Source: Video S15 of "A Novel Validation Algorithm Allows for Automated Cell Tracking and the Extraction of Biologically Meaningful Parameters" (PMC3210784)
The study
The authors film unstained cells in culture dishes and develop software that detects each cell, follows it from image to image and checks its own tracks for errors. Most of the work uses adult rat pancreatic stem cells.

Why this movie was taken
It belongs to an additional data set (D) testing the approach on another cell type, human dermal fibroblasts in passage 7, grown from explants of isolated dermis in DMEM with 10% serum at 37 °C and 5% CO2. No drug treatment is described. This is position 1 of 4. Single panel, greyscale, transmitted light, no fluorescent marker. The general methods give a 4x phase-contrast objective and 1.6 µm per pixel in the raw 1376 x 1038 images; the contrast mode and exact scale of this 640 x 480 file are not stated. The data set covers more than 10 days; the frame interval is not given, and there is no printed clock or scale bar. Many frames in the file are repeats.

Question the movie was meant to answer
How do the fibroblasts behave over days in culture, in number, size and area covered, and can individual cells be followed?

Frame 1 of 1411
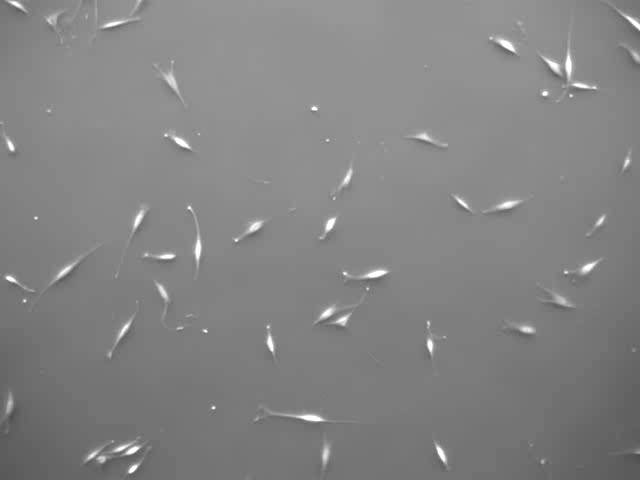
These are human dermal fibroblasts, the cells that build and remodel the collagen matrix of skin, here growing on plastic after seven passages. A fibroblast grips its substrate through integrin-based adhesions, pushes out a leading edge by actin polymerisation and hauls its rear forward with myosin. Growth factors in the 10% serum are known to drive both migration and division, and crowding later restrains both. With no drug described, the experiment follows how single cells move, spread and multiply over days as free space runs out.

At the start the population is sparse: some forty to fifty cells lie scattered with bare substrate between most of them, so few are in contact, apart from small clusters that could be recent sisters or chance neighbours. Nearly all have attached and polarised into spindles with one or two long processes, and several split or fan out at one end, as in the close-up, probably protrusions or trailing tails; a still cannot say which. Their narrow, bright bodies suggest thick cells not yet flattened, though thin lamellae may be too faint to see here. Their long axes point in many directions, so no shared alignment has emerged. The small round bright bodies are probably debris or dead cells, and no division is evident.

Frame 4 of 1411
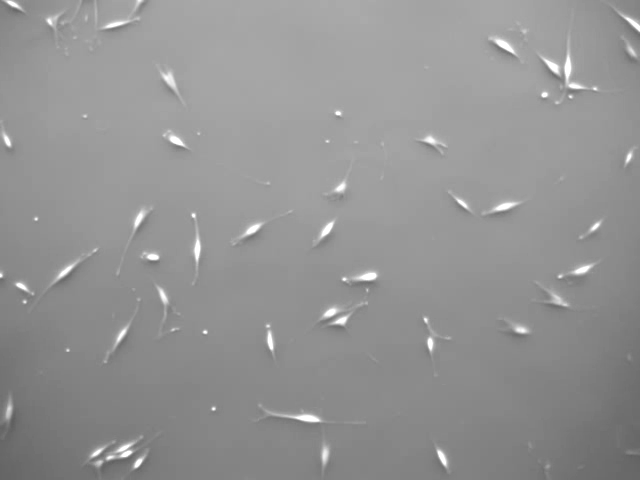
The fibroblasts are crawling and reshaping one by one, each on its own cycle of protrusion, adhesion and contraction, while cell number looks unchanged and no division is visible. One central cell shifts its body forward with a broad, ragged front ahead and a thin process behind, the front-to-back polarity expected of a migrating fibroblast. Three others shorten: the body closes on a bright process tip that stays nearly in place while the opposite end withdraws. That fits myosin contraction pulling the cell toward a firm adhesion as its rear lets go, and suggests that at least some processes noted earlier lead rather than trail. The most compact cell could instead be rounding for mitosis; later frames must decide.

Elsewhere processes fork or lengthen, but most cells barely move. The central spindle's long process is probably not new, since its tip was already faintly visible in the same spot. One small round body drifts freely, supporting debris or a detached cell.

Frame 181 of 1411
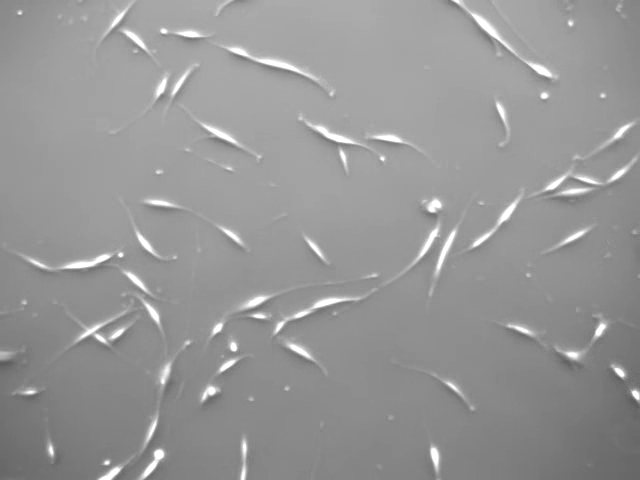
The fibroblasts have moved from mostly solitary crawling to meeting and following one another, while still having plenty of free substrate. Many now lie end to end or side by side in curved chains, the longest running from the centre toward one edge. These chains are fluid: one formed earlier in the lower left largely broke up and rearranged. That suggests weak or transient contacts, perhaps cadherin-based as known in other fibroblasts, combined with guidance along a neighbour's body; alignment remains local.

One cell in the close-up advanced while leaving a fine thread on the substrate, which persisted after the body left. This looks like a stretched tail or retraction fibre, so at least some long processes do trail.

Visible cells rise from about forty-five to nearly seventy, and division accounts for at least part of it. Beside the main chain a spindle abruptly rounds, becomes two linked bodies within about a dozen frames, and these stretch into two neighbouring spindles, as daughters do when they rebuild adhesions. A second spindle at the chain later draws up into a ball on a thin strand and is two-lobed by the end, so the knobbly cluster there is more likely dividing than dying. Bodies remain narrow and bright, so general flattening has not begun.

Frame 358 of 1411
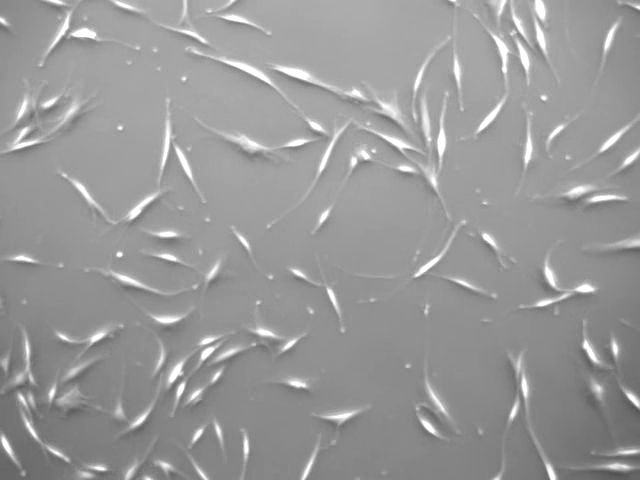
The fibroblast population is now expanding clearly, and side-by-side packing is beginning to replace the end-to-end chains. Visible cells rise from nearly seventy to about a hundred and fifteen, most densely at the lower left, where short spindles gather in locally parallel groups. Division contributes directly: at the lower left a plump cell becomes two bright, knobbly bodies that draw apart into two spindles, and other compact cells there pass through the same shapes. The two-lobed body beside the central chain likewise lengthens into what look like two overlapping spindles, so it was mitosis rather than death. Immigration may add more.

The long central chain kept changing members, then broke up, confirming that these contacts are transient. Neighbours probably align by deflecting one another on collision and crawling along each other's flanks, which would explain why order stays patchy. A few cells now spread into broad, ragged fans, one of them at the lower left, and a faint, flat cell at the lower right hardly moves while others pass it. Most cells remain narrow, and ample bare substrate means crowding is not yet restraining growth overall.

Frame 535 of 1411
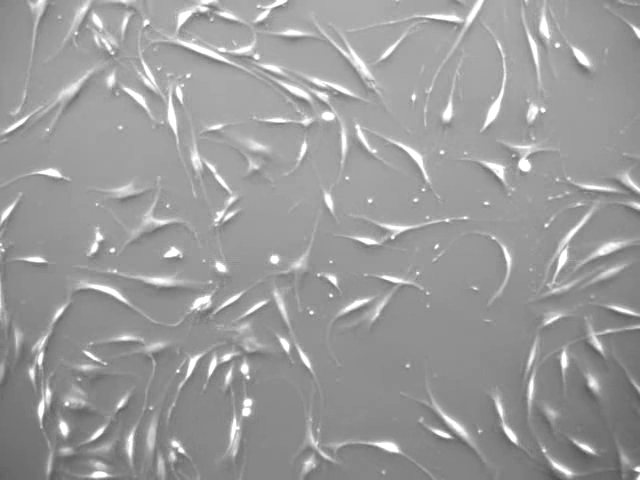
The fibroblasts keep multiplying, and their local alignment is curling into arcs and loops. Visible cells now number about a hundred and fifty. Division gains support in the close-up: a knobbly body midway through is followed in the same place by two short cells joined by thin strands, probably sisters respreading along retraction fibres. The lower left catches one almost complete: a spindle gathers, rounds into a ball and, within three frames, is two equal, touching balls, which is what cytokinesis produces. Other single round bodies may be mitotic, dying or detached.

Spindles line up along a curved path at the lower left, around a broad, dim, flat cell that stays roughly in place, and a similar loop has formed at the lower right around another flat, stationary cell. Slow, spread cells may act as obstacles that deflect crawlers along their edges. Two arched neighbours in the close-up also barely relocate while the cells around them change, so motility differs greatly between cells. More cells are broad or star-shaped, but open substrate persists, so the culture remains subconfluent.

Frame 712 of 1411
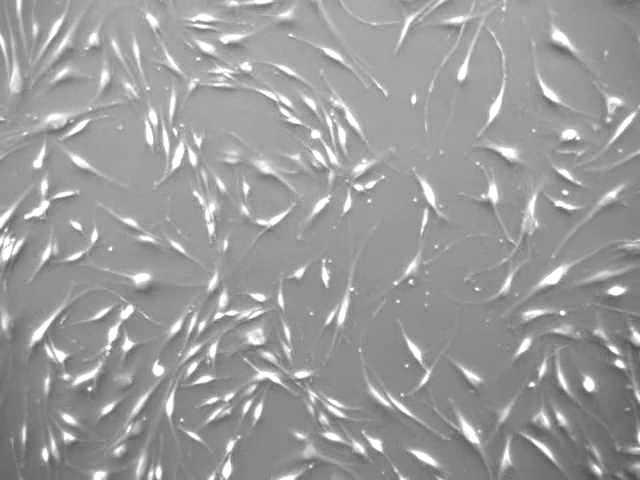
The fibroblasts are changing from loops of single spindles into broad streams several cells wide, and the individual cells are mostly becoming shorter. Visible cells approach two hundred, mostly on the left, where a diagonal stream fills in across the close-up and a curved band forms around a sparse patch above it. Packed spindles probably steer one another by contact, while repeated division yields smaller cells with less room to stretch. The touching round pair at the lower left draws apart along a shared strand and elongates, confirming it as sisters.

The arched cell in the close-up slides along its own curve and leaves a long thread behind, so its arch partly records its path. The spindle above it stays in place, then gathers into a bright, rounded body with its long processes still attached, possibly entering mitosis.

The flat cells at the centre of the two lower loops stay where they are but thicken. The left one first becomes ring-like, then a brighter, compact cell with a process; the right one gathers into a bright ball. Both are probably giving up spread area while staying attached as crawlers crowd around them. Bare substrate toward the lower right means contact inhibition, if any, is local.

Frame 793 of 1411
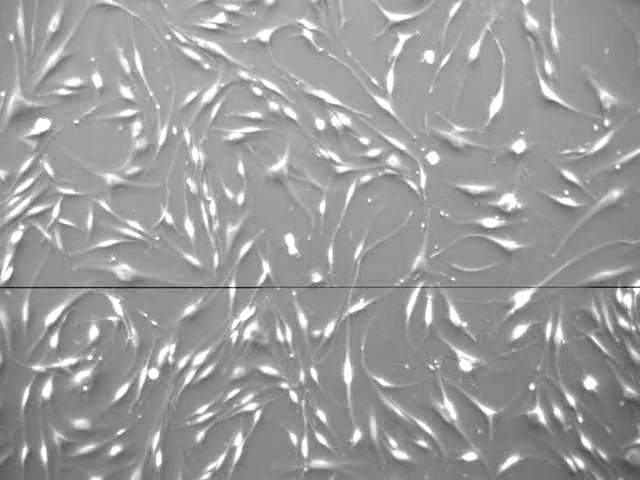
The fibroblasts are now moving into the remaining gaps, and their streams are lengthening and merging. The curved band in the upper half straightens into a diagonal stream reaching the centre, short spindles enter the sparse patch beneath it, and others line up side by side in the open area to its right. Bare substrate still separates many cells, so crowding has not stopped migration.

Division continues to add cells: a two-lobed bright body in the close-up is probably another cytokinesis. Two other round bodies stay in place while neighbours travel several body lengths. The one at the lower left may be delayed in mitosis, poorly attached or dying. The one at the lower right is the cell that was flat at the centre of its loop and still changes outline, so it is probably alive but barely spread. The bright cell with long processes, earlier suspected of entering mitosis, keeps its processes and does not divide.

A broad, ragged cell also holds its position while spindles stream past and arch below it, strengthening the idea that slow, spread cells deflect crawlers. The lower-left loop persists despite changing members, and the compact cell at its centre stays too.

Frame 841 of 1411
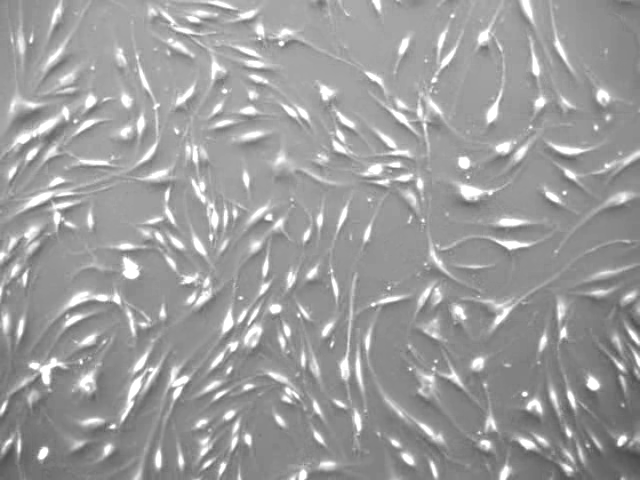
The streams keep re-routing as fibroblasts move into the remaining gaps. Long spindles cross the sparse patch at the upper left in a new sideways band, short ones fill the central gap, and the diagonal stream loosens into smaller parallel groups. Shared alignment is therefore still temporary, although the broad, ragged central cell again holds its place.

In the close-up, the stationary cell with long processes changes slowly, then enters mitosis abruptly. Its body brightens and draws in, within about three frames, to a smooth ball held between two taut threads, the remains of its processes. A few frames later the ball is two-lobed and one thread has let go, so cytokinesis is probably under way. Crossed spindles at the loop's left edge also suddenly draw into a bright star-shaped cluster, whose meaning is unclear. A loop cell rounds and then elongates again, perhaps after dividing.

The central two-lobed body gives way to short spindles, supporting cytokinesis. The lower-left round body merges into neighbouring spindles, so it was alive; the lower-right one stays unchanged.

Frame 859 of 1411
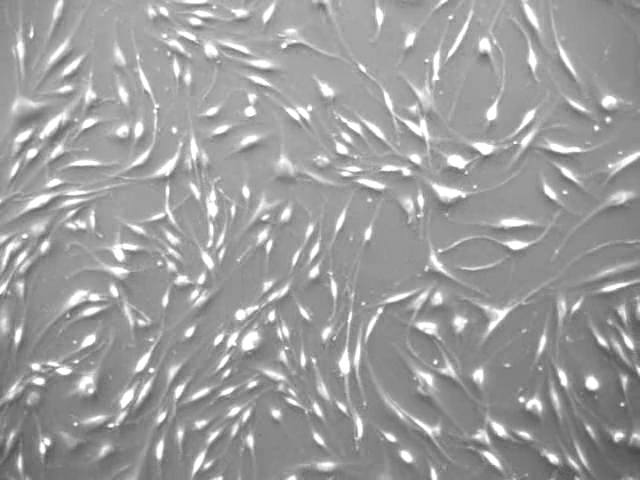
The rounded fibroblast in the close-up completes its division. Its two lobes resolve into two separate bodies, and the lower one flattens into a spindle with curved processes reaching back toward where the mother's process lay. The upper stays more compact. A mother that keeps adhesive strands through mitosis can guide its daughters' respreading along them, as shown in other adherent cells [PMC7614879]. Separation takes only a few frames, while respreading is slower.

The star-shaped cluster at the loop's left edge also loosens into short, separate spindles. That fits another division or a passing contraction of crossed cells. Within the diagonal stream, a large cell stays in place and becomes rounder and brighter, perhaps entering mitosis.

Migration continues around them, but the streams and loop largely keep their layout. The broad central cell holds its place while its body becomes more compact, and the round body at the lower right remains unchanged.

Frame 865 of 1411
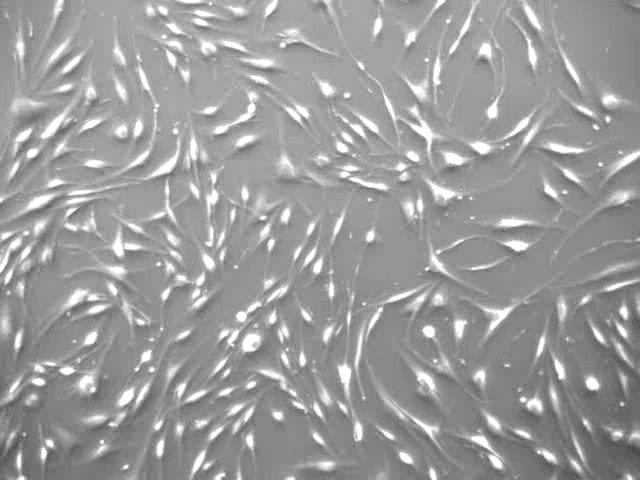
A fibroblast in the close-up has abruptly rounded up, probably to enter mitosis. It holds its broad, stretched shape at first, then draws in to a smooth, bright ball in the same place, faint threads still running close by. In other adherent cells, focal adhesions are dismantled at mitotic entry [PMC9106588] while RhoA-driven actomyosin tension and internal pressure round the cell, with retraction fibres keeping it anchored. Detachment or early death could look alike, so two daughters are needed to decide.

The large cell in the diagonal stream also becomes rounder and more sharply outlined, but more gradually, and it shows no furrow; mitosis remains only possible there. In the upper left, a compact ball is replaced within a few frames by two bodies, one small and upright, the other drawn out until it touches a neighbour, so that cell has probably just divided. The compact upper cell of the presumed sister pair in the lower left also appears to lengthen, which supports division.

Elsewhere migration makes only small shifts: the streams and gaps keep their layout, and the lower-right round body remains unchanged.

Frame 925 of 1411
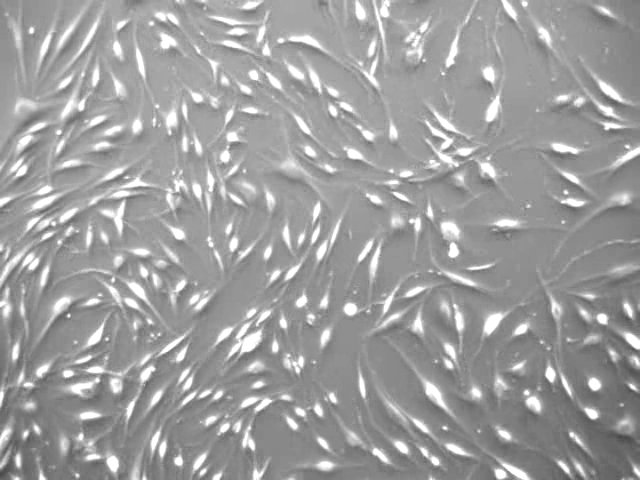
The rounded fibroblast in the close-up most likely completed mitosis: its smooth ball becomes a lobed mass, then gives way in the same place to two short cells that elongate among their neighbours. Daughters probably re-form adhesions and spread as cortical tension falls, although the furrow is still unresolved.

Rounding does not have one outcome. To the left, a large tailed cell rounds while taut threads still tether it at both ends. It shifts down as the upper thread gives way, and a ball then appears well above, as if elastic recoil had carried it there. A smaller round body parts from it and stretches into a spindle beside an existing one, while the larger remains a ball; the unequal sizes leave open whether this is division or a tethered neighbour letting go. The upper spindle also rounds, but remains a ball much longer. It moves abruptly as the arched strand tied to it contracts, so tension probably drags it, and it ends irregular. Mitotic delay, poor attachment and death all remain possible.

The bright cell in the diagonal stream becomes irregular and elongated without clear daughters. Meanwhile, migration fills the upper-left gap with parallel spindles but opens space near the centre, so the population is denser yet still mobile. The broad central cell and the lower-right ball stay put.

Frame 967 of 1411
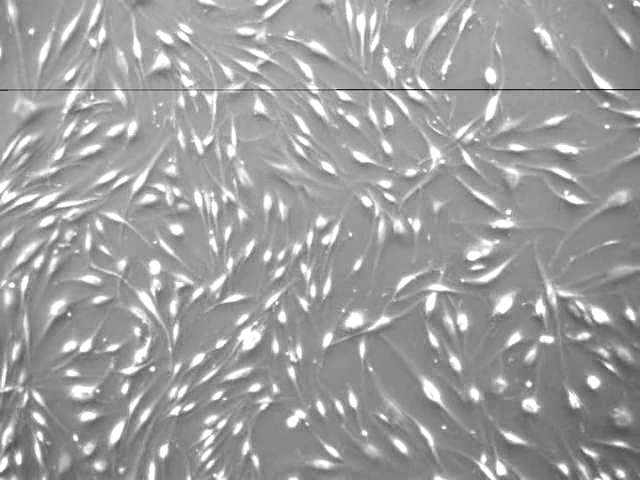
The fibroblasts are closing the diagonal gap beside the lower-left loop: short spindles enter from its upper edge and line up along it, so two streams begin to merge. Contact guidance probably steers them. At the upper right, crossed cells draw together at one point, then splay outward like spokes, so their crowding is transient.

In the close-up, a loop cell creeps along the curve and lengthens its lower process while a forked tail trails behind it. Another cell draws out a long thread that thins and largely fades as its body shifts, fitting rear retraction. Two larger cells nearby hardly move. A ball newly appears just outside the loop, a possible mitosis without daughters yet.

The persistent central ball finally becomes a larger, lobed mass as a spindle reaches it; late division, respreading or blebbing death all fit. The irregular body above and to its right broadens into ragged, apparently separate bodies, making survival likelier than death. The broad central cell loses its distinct body, leaving faint streaks, so it flattened, moved or was overrun. The lower-right ball remains unchanged.

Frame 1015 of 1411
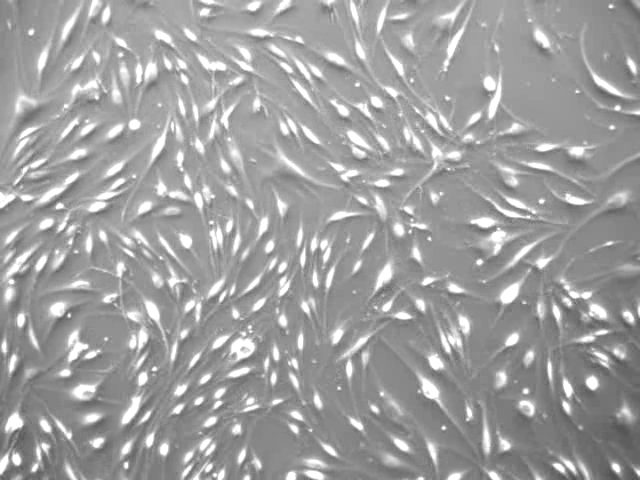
The fibroblasts keep dividing and respreading into the remaining space. In the close-up, a plump spindle briefly keeps a long process, rounds into a ball, becomes a lobed mass and then gives way to flatter, short cells. The arched spindle above it shortens into a compact ball, pinches in the middle and stretches into two short spindles. The ball just outside the lower-left loop also becomes two-lobed, and its halves part and elongate. All three sequences fit mitosis, although crowding makes some daughters hard to assign afterwards.

Rounding also reverses without division: the lobed mass nearby slowly stretches into one spindle and crawls up into the gap, so it was alive and probably regained polarised adhesion. By contrast, the bright mass in the diagonal stream becomes hollow-looking, with small bodies around it, possibly blebbing or dying.

The broad central cell regains a distinct, tapered body where only streaks remained, so it had probably flattened rather than left. The branched cell at the spoke-like hub stays anchored while neighbours rearrange. Streams continue packing the left half, but open substrate persists on the right.

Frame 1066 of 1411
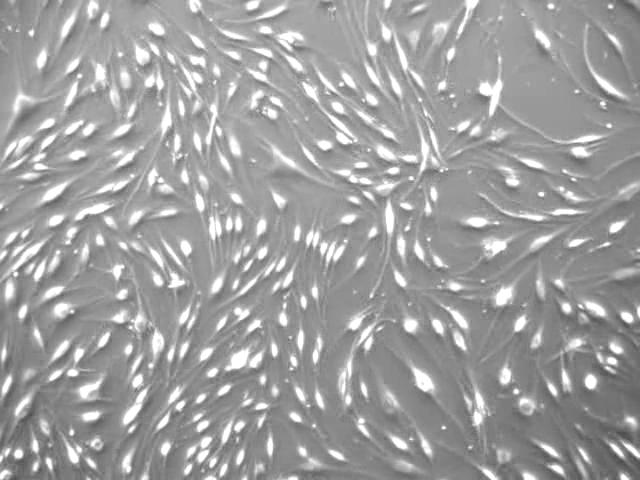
The fibroblasts are turning crossing points into streams, and a few stationary cells shape the routes. At the spoke-like hub, the branched cell keeps its star shape only at first. It draws in to a compact knot pressed against other bright cells, and after one of them slides off, a long spindle lies there, running with the stream that enters from above, so its anchorage was temporary.

In the close-up, a plump cell crawls quickly up toward that stream, then stalls with a long curved tail still attached below. Rear adhesions probably resist myosin contraction, uncoupling body advance from tail release. Crawlers line up in a new arc around a large spindle that barely moves, again fitting contact guidance. Its neighbour creeps upward and becomes compact, possibly before mitosis. Lower down, spindles converge into a ragged bright cluster, whose fate is unclear.

Such fast crawlers are now exceptions: on average, bodies shift roughly half as far per frame as in the sparse culture, as expected if crowding restrains migration. The hollow-looking mass in the diagonal stream becomes bright and irregular rather than fragmenting, weakening my suggestion of death. The broad central cell and lower-right ball stay put.

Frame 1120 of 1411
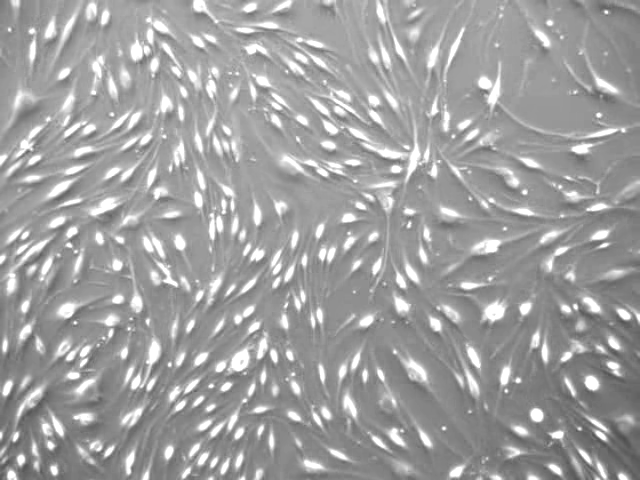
The fibroblasts are dissolving the arc beside the large, slow spindle: its members separate over this interval into short, roughly parallel cells. The arc probably depended on crawlers passing through rather than on stable adhesion between them. The ragged cluster below also resolves quickly into separate spindles, so it was most likely a passing crossing.

The cell stalled above keeps its long tail anchored while its body creeps upward and flattens into a broad, triangular front, as expected if it keeps protruding against a stuck rear. A smaller spindle apparently crawls up from the dispersing arc and aligns along that tail, so the tail may itself guide neighbours. The compact cell I thought might precede mitosis instead becomes irregular and tapered without daughters.

Late in the interval a ring-like cell at the lower right abruptly becomes a smooth, bright ball, either rounding for mitosis or losing adhesion. The bright mass in the diagonal stream looks hollow again but stays whole, so its fate is open. Substrate remains open at the upper right.

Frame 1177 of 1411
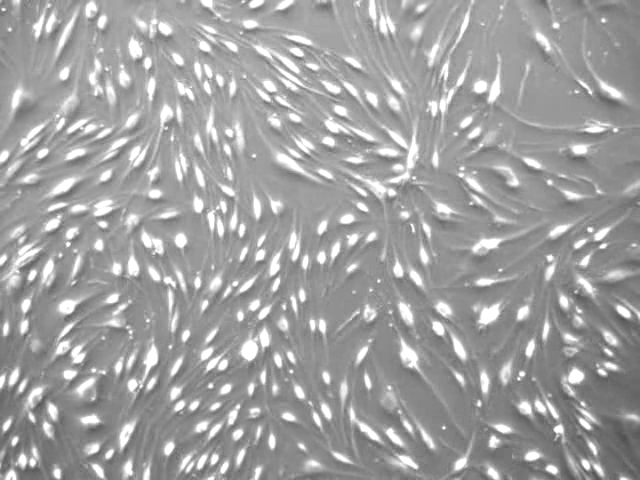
The fibroblasts are still dividing in the crowded lower right, and this interval gives one of the clearest cases, although total number is nearly level at about three hundred and fifty. In the close-up, a smooth ball pinches within about three frames into two touching bodies, which separate and flatten more slowly into short spindles. That fits cytokinesis followed by daughters rebuilding adhesions, so this rounding was mitosis rather than detachment.

The long-standing ball inside the lower-right loop also changes at last. It turns oblong, puts out a process, shifts a little, briefly shows two touching lobes and then becomes one compact body again. It was therefore alive. A cleavage furrow that formed and regressed would do this and leave a binucleate cell, but two overlapping cells could look similar.

Near the hub, the small spindle crawls up along the stalled cell's tail into the crowd, strengthening the idea that tails guide neighbours. The tail then shortens, as expected once rear adhesions yield. The hollow-looking mass in the diagonal stream tightens into a smooth ball, reopening mitosis without proving it. The large bright cell in the close-up changes outline but does not divide. The streams largely keep their layout, and substrate stays open at the upper right.

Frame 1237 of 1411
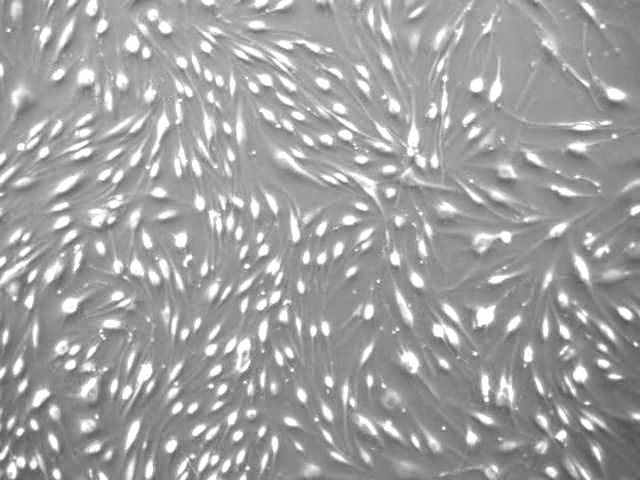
The fibroblasts remain mobile in the crowd but have slowed to well under half their early pace on average. Individual cells still regroup while the large streams largely keep their course. In the close-up, a plump cell crawls slowly up and toward a pair of parallel spindles, lengthens as it arrives, and nestles against one of them. This is alignment through contact, although their outlines become too tangled to separate.

Nearer the hub, a bright tapered cell changes gradually: its bulk dims into a flat, hollow-looking sheet while a bright projection emerges at one side and condenses into a rounded body on a short neck. One cell may be flattening its rear while shifting its thick cell body forward, or two overlapping cells may be separating; unequal division is less likely without a preceding mitotic ball.

The smooth ball in the diagonal stream opens again into an elongated, hollow mass without clear daughters, weakening my renewed suggestion of mitosis. Its repeated reshaping suggests a living cell, perhaps arrested or vacuolated. The hub loosens only late, and the upper right stays sparse.

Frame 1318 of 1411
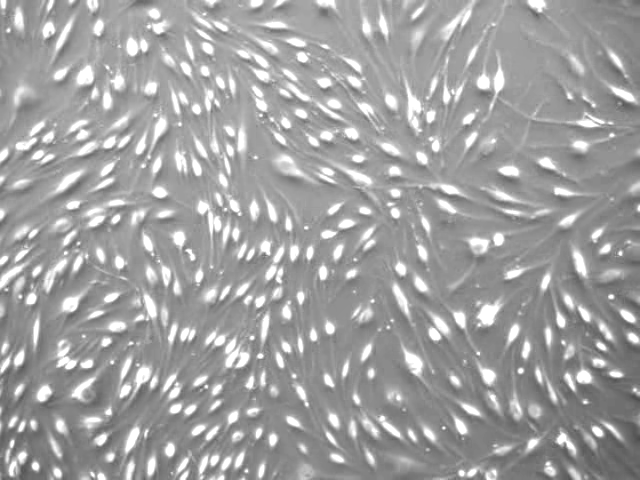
The fibroblasts are turning the hub back into a through-route: a long spindle stretches sideways across it, then crawls out to its right, and others line up ahead, joining the diagonal stream to the sparser right side. Contact guidance probably carries one stream into the next as the crossing clears.

In the close-up, a tangled group yields a bright ball that creeps slowly upward, then tapers and extends a process, while a neighbouring spindle slides the opposite way. No paired daughters appear, so this looks like reversible rounding and repolarisation. Below, a spindle dims and is replaced by a smooth, faint disc without visible processes, which persists. Lysis would reduce its optical contrast this way, but flattening or a move out of focus could too.

The body on a short neck now sits apart from the hollow-looking cell, which favours two cells separating over one shifting its bulk. Another body briefly becomes lobed, but its outcome is lost among neighbours. Substrate at the upper right remains open.

